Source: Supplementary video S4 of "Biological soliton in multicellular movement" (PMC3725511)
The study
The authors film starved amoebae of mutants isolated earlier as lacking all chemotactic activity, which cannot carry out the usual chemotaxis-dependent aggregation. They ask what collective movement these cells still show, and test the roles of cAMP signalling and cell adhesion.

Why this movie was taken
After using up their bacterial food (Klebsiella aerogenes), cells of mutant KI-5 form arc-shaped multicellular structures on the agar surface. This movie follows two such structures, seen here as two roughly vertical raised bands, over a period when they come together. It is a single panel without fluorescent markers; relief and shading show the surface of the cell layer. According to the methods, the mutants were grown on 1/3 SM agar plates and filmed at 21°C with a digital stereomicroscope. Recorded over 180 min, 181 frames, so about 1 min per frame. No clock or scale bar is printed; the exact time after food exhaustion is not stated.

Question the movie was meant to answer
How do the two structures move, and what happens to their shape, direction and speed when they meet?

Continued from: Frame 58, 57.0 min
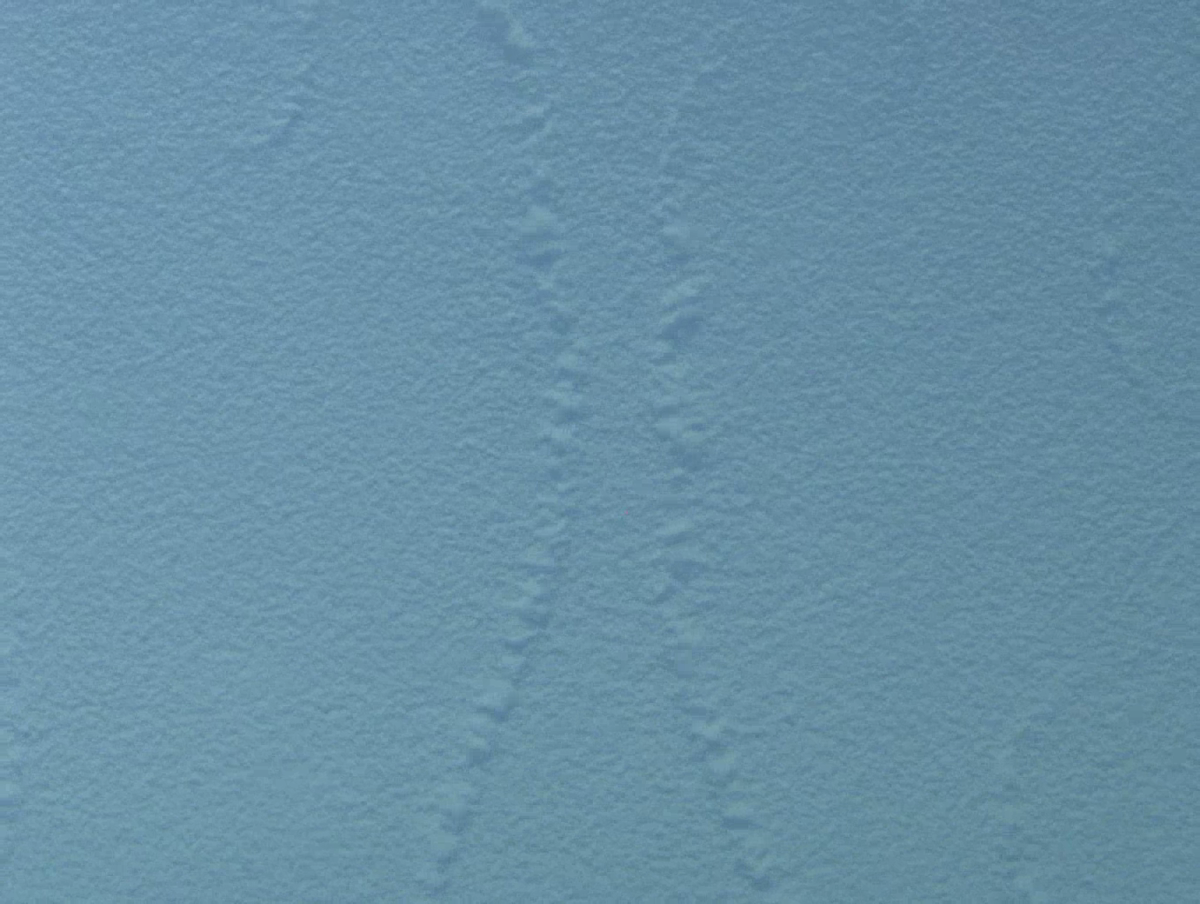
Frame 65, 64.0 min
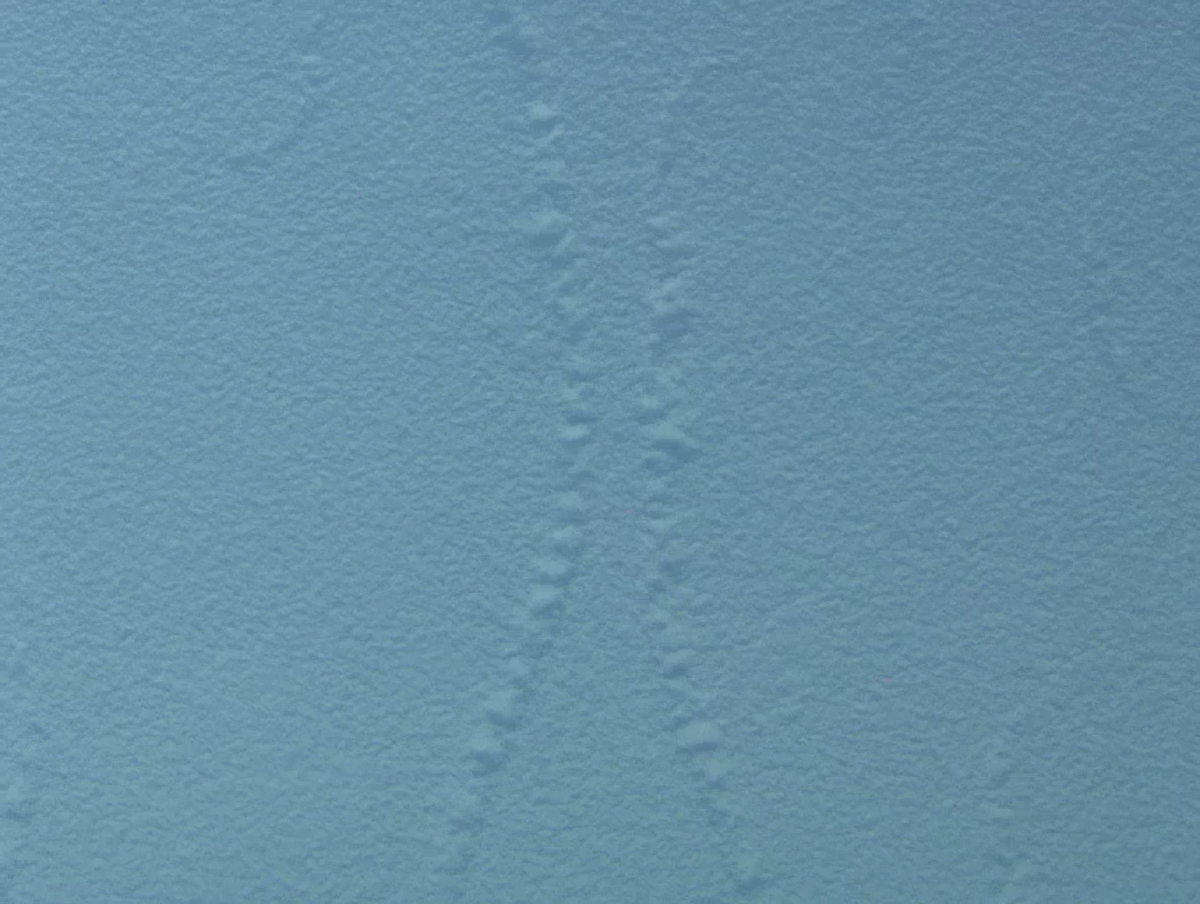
The amoebae in both bands keep their opposing headings and have closed roughly a third of the narrowest gap, but the raised fronts still do not meet. The facing right front and the fainter band behind it advance by similar small distances, so even at this range the cells show no clear acceleration, turn or stall.

In the lower right band, a chain of small lumps now occupies the previously flattened stretch, in line with the pieces on either side. This favours the idea that a low sheet of cells still linked them, with cells piling up again inside it, although recruitment from the carpet could also fill the space. Just above, neighbouring lumps have gathered into a broader, branched cluster near the closest point. The lower left band has gone the other way, its nearly continuous edge separating into distinct groups. Probably adhesion repeatedly bunches and releases cells without resetting their shared direction.

Behind the left band, the hooked remnant still advances but is flatter and fainter, while lower down another beaded band is coming into view and follows the left band on the same heading. Fronts therefore travel in succession over the same carpet, so the left band has not used up or permanently cleared the cells behind it.

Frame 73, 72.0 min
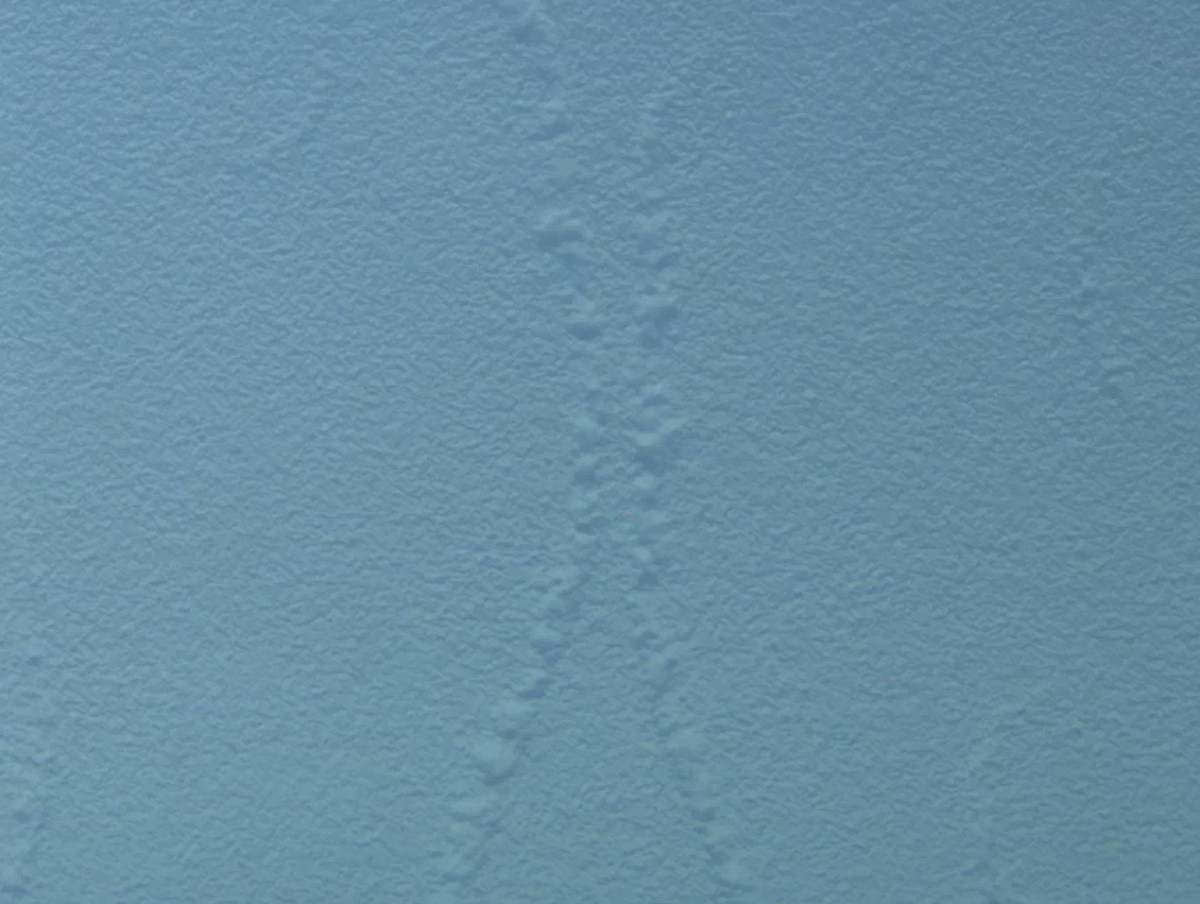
The amoebae in the two bands are now starting to meet at the middle, where the gap has shrunk to about the size of a lump and small piles partly bridge it. Raised clusters from opposite fronts are probably making first contact here. Lower-lying cells could have touched earlier, since the carpet fills the space between the bands, and single cells are not resolved.

Both lines remain distinguishable, with no common mound and no visible recoil. Above and below, where they are still apart, the fronts keep advancing, as does the fainter band at the far right. Near-contact has therefore not stopped or turned either band as a whole, but it is too early to tell merging from passing through.

In the lower left band, the row of broad lumps just below the meeting point has broken into smaller ones, while the right band opposite has become more distinctly beaded. Similar repacking occurred well before contact, so it need not be a response to the meeting.

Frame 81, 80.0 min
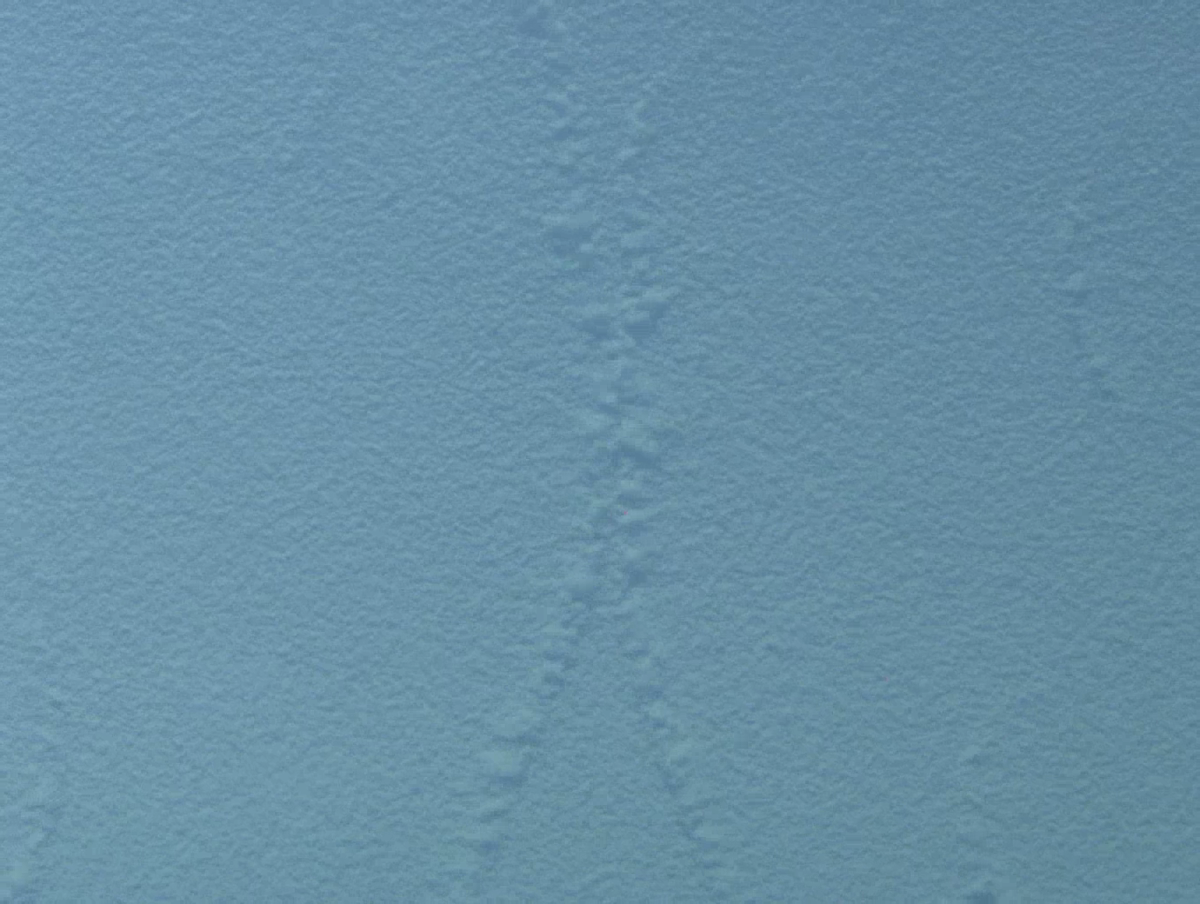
The amoebae of the two bands are now in broad contact: along the middle, the two rows of lumps have closed into one irregular column, and the junction has spread both up and down from the first meeting place. Two bowed fronts on opposing headings would meet progressively in just this way, so no adhesive zippering is needed to explain it, although cell-cell adhesion may help.

Where the bands are still apart, above and below, both keep advancing, as does the fainter band at the far right. Contact in the middle therefore neither halts the free stretches nor visibly pulls them in faster, which suggests heading is maintained locally within each front.

Inside the column, lumps interlock and their band of origin is becoming hard to assign, yet no large common mound builds up, as might be expected if both fronts simply jammed. Cells are probably intermingling or slipping past one another, but merging and passing through still look alike here. In the lower left band, still out of contact, the large rounded lump has flattened, continuing the earlier repacking.

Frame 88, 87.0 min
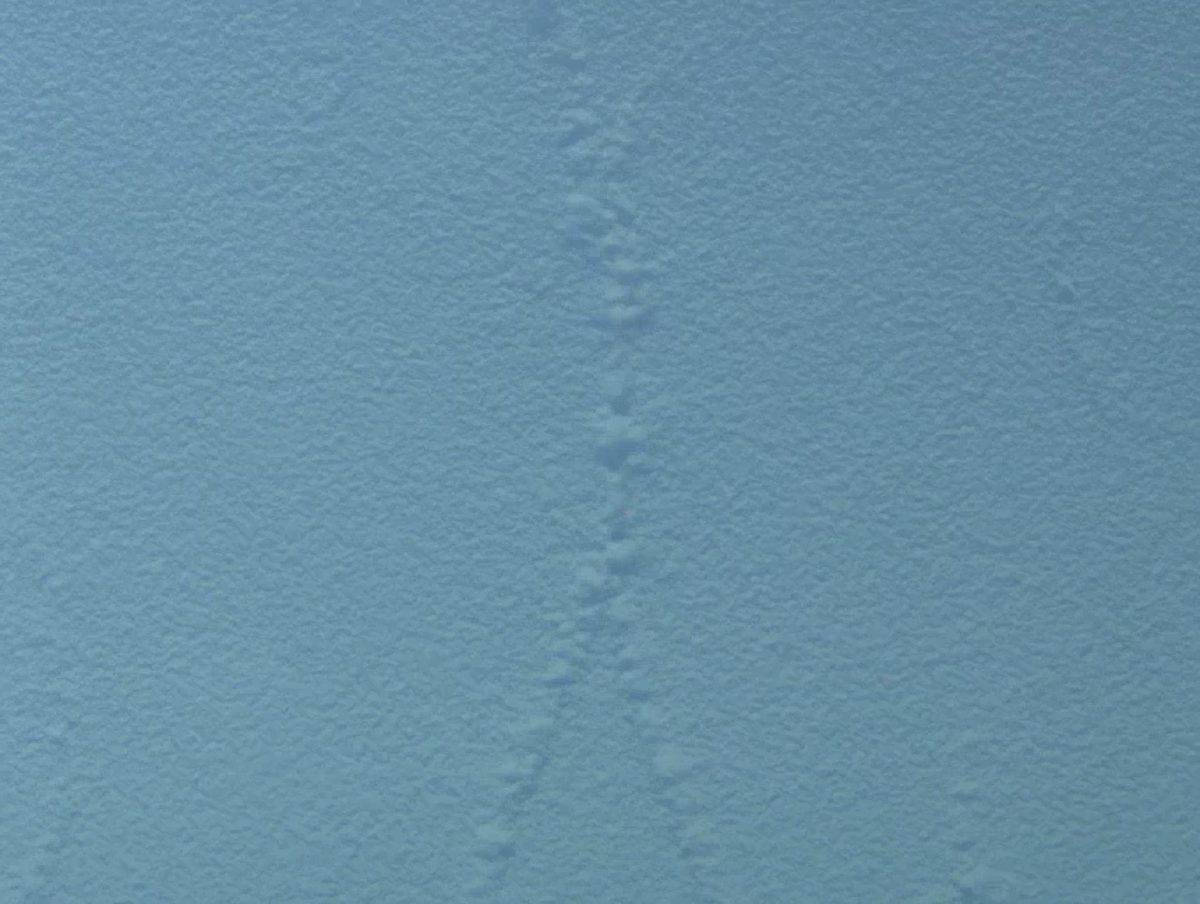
The amoebae of the two bands now overlap in the middle: the irregular double row has narrowed to a single file of compact lumps with flatter stretches between them. Continued crawling on opposing headings would bring the fronts on top of one another in this way, so no extra pull is needed. Contact has also spread farther up and down, while the still-separate lower arms keep converging and the faint band at the far right advances as before.

Within the column, several lumps were briefly broad across the line before becoming more compact, probably as clusters from both sides coalesced or interleaved. Yet they remain modest in height and width, despite two bands sharing the space. Cells may be slipping between or over one another, or spreading into the low layer, rather than simply piling up. No front has clearly emerged on the far side, so fusion and passage remain open; separation into two outgoing lines would favour passage.

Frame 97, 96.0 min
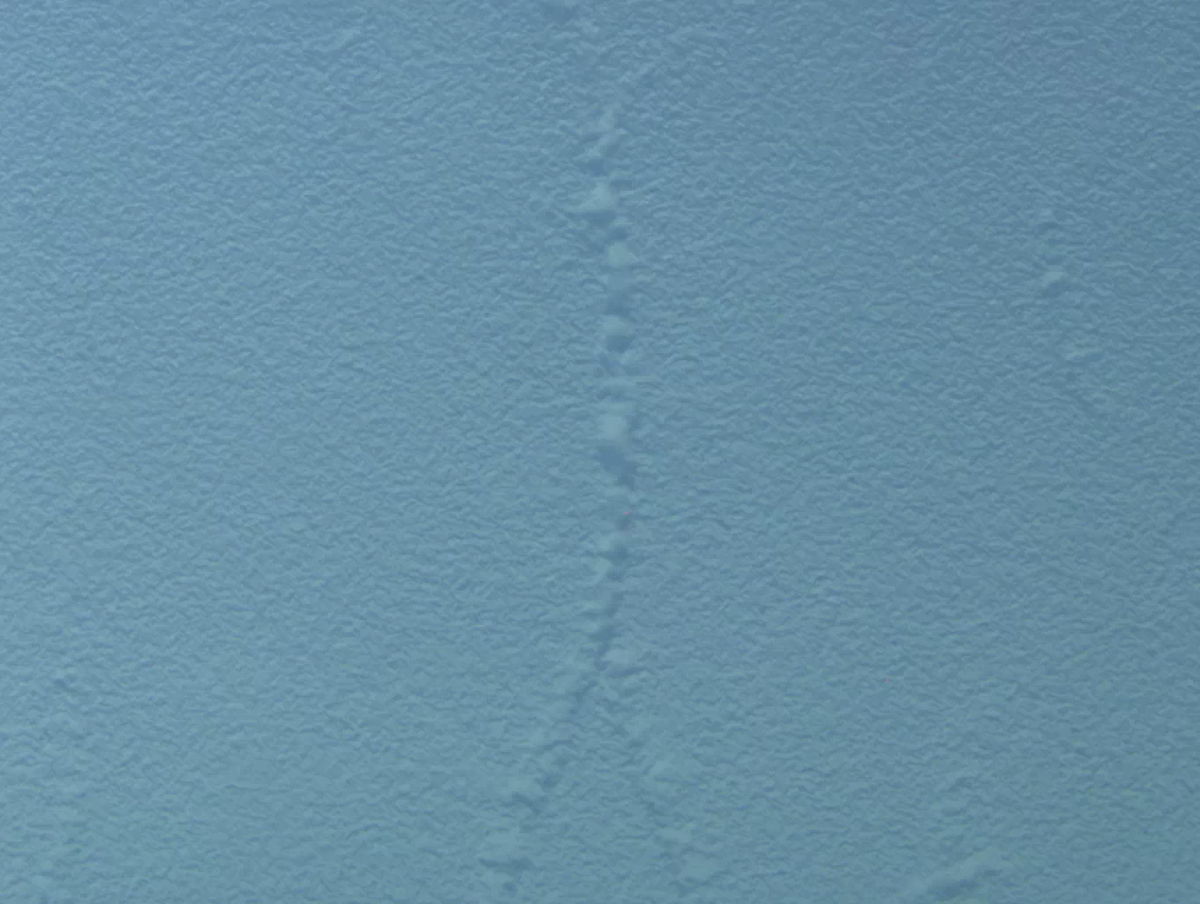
The amoebae are now sharing one narrow line along most of the meeting zone. In the upper part the broad, interlocked double row has tightened into a single file of separate lumps, and the junction has zipped farther down as the lower arms keep crawling together. The middle, which met first, has hardly shifted, as expected where two opposing fronts lie on top of each other.

This overlap is not yet evidence of fusion or arrest. The faint band at the far right advances only a fraction of a lump's width over these nine minutes, so two fronts at that pace would take tens of minutes to clear each other. The column also still does not swell into a mound; cells are probably interleaving or spreading into the carpet rather than jamming.

Just above the junction, the left front's edge runs almost unbroken into the shared line, while the lower right arm has become fainter and looser, probably another temporary repacking. At the lower end of the far-right arc, a compact pile has come into view and grown into a broad oblique ridge, perhaps where that arc meets another front at the edge of the field. No outgoing front is visible on either side of the main line.

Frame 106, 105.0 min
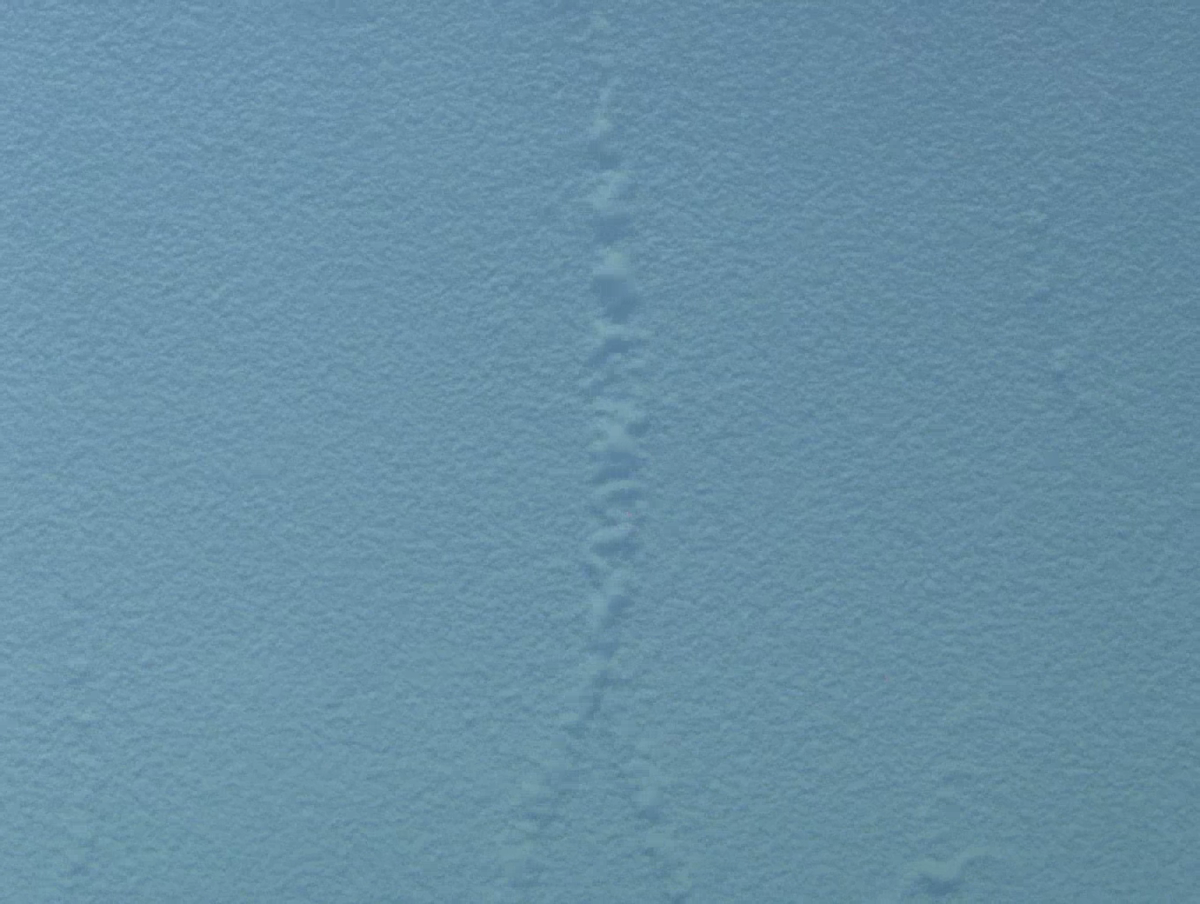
The shared line is now starting to broaden again in its middle, the stretch that has been in contact longest. The single file of compact lumps there has opened over the last few minutes into elongated ridges lying across the line, with small piles on both flanks. Amoebae from each band are probably continuing on their original headings and beginning to come out on the far sides. The place and timing fit passage better than arrest, but clusters here have widened and tightened before, and no continuous outgoing front is visible yet, so repacking within a fused line remains possible.

Farther up, the line is still a narrow file, with lumps gathered into fewer, larger piles. Below, the junction has zipped farther down as the arms keep converging, the left one now flatter and more broken. The far-right band moves on at its usual slow pace, so the contact stretch still reorganises locally.

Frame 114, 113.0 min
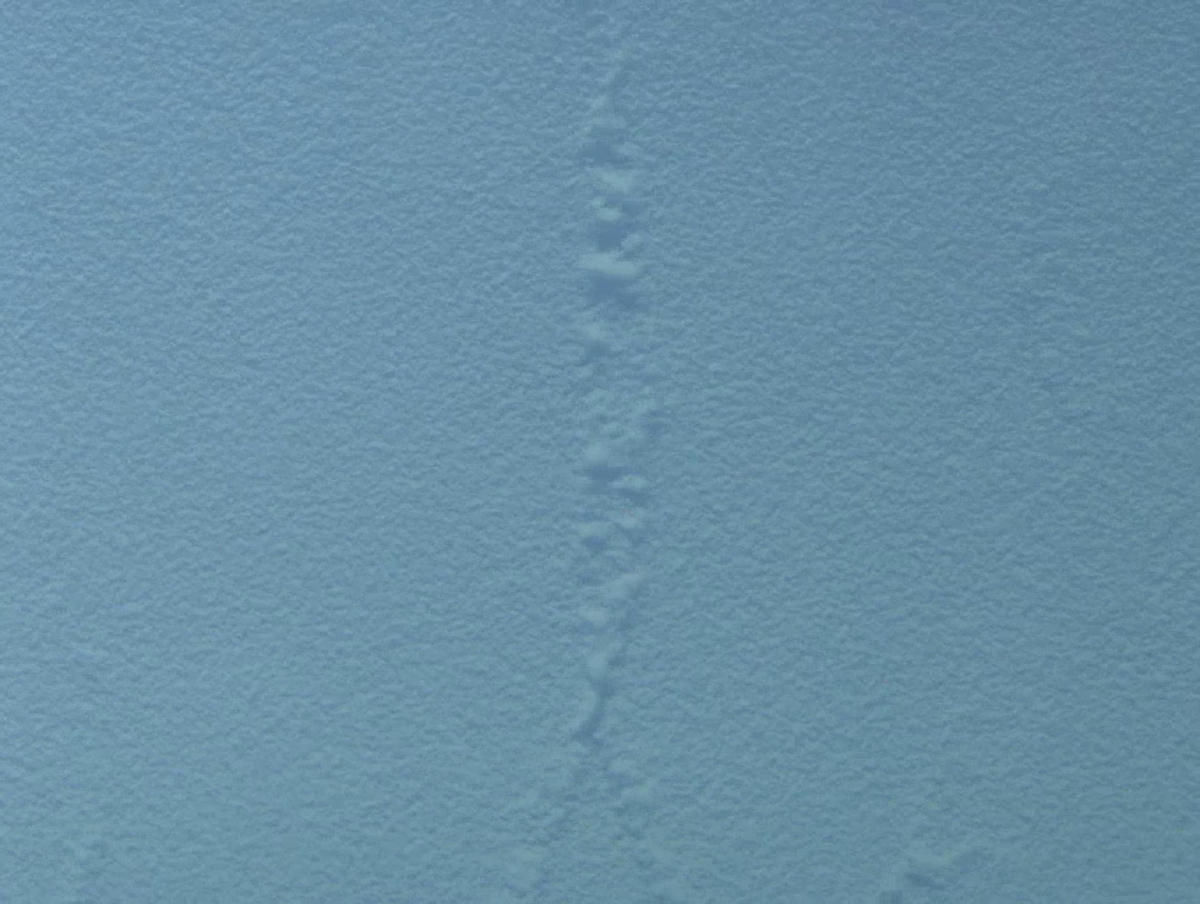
The amoebae in the middle of the shared line are now sorting into two rows again. The ridges that lay across the line have broken into pairs of lumps on its two flanks, with flatter carpet starting to show between them. This strengthens the reading that the bands pass through one another, each keeping its heading, and argues against stable fusion. Cells turning back at contact could also give two rows, however, and unlabelled clusters cannot be assigned to a parent band.

The upper stretch, which met later, has changed from compact lumps to piles drawn out across the line, much as the middle did before it divided. Below, the last arms are still zipping together into a narrow ridge. Contact, overlap and separation therefore seem to run as a local sequence along the line, probably as adherent clusters stretch and break apart while their cells keep crawling in opposite directions.

The upper far-right band has flattened almost out of view without meeting any opposing front, so fading alone need not reflect collision.

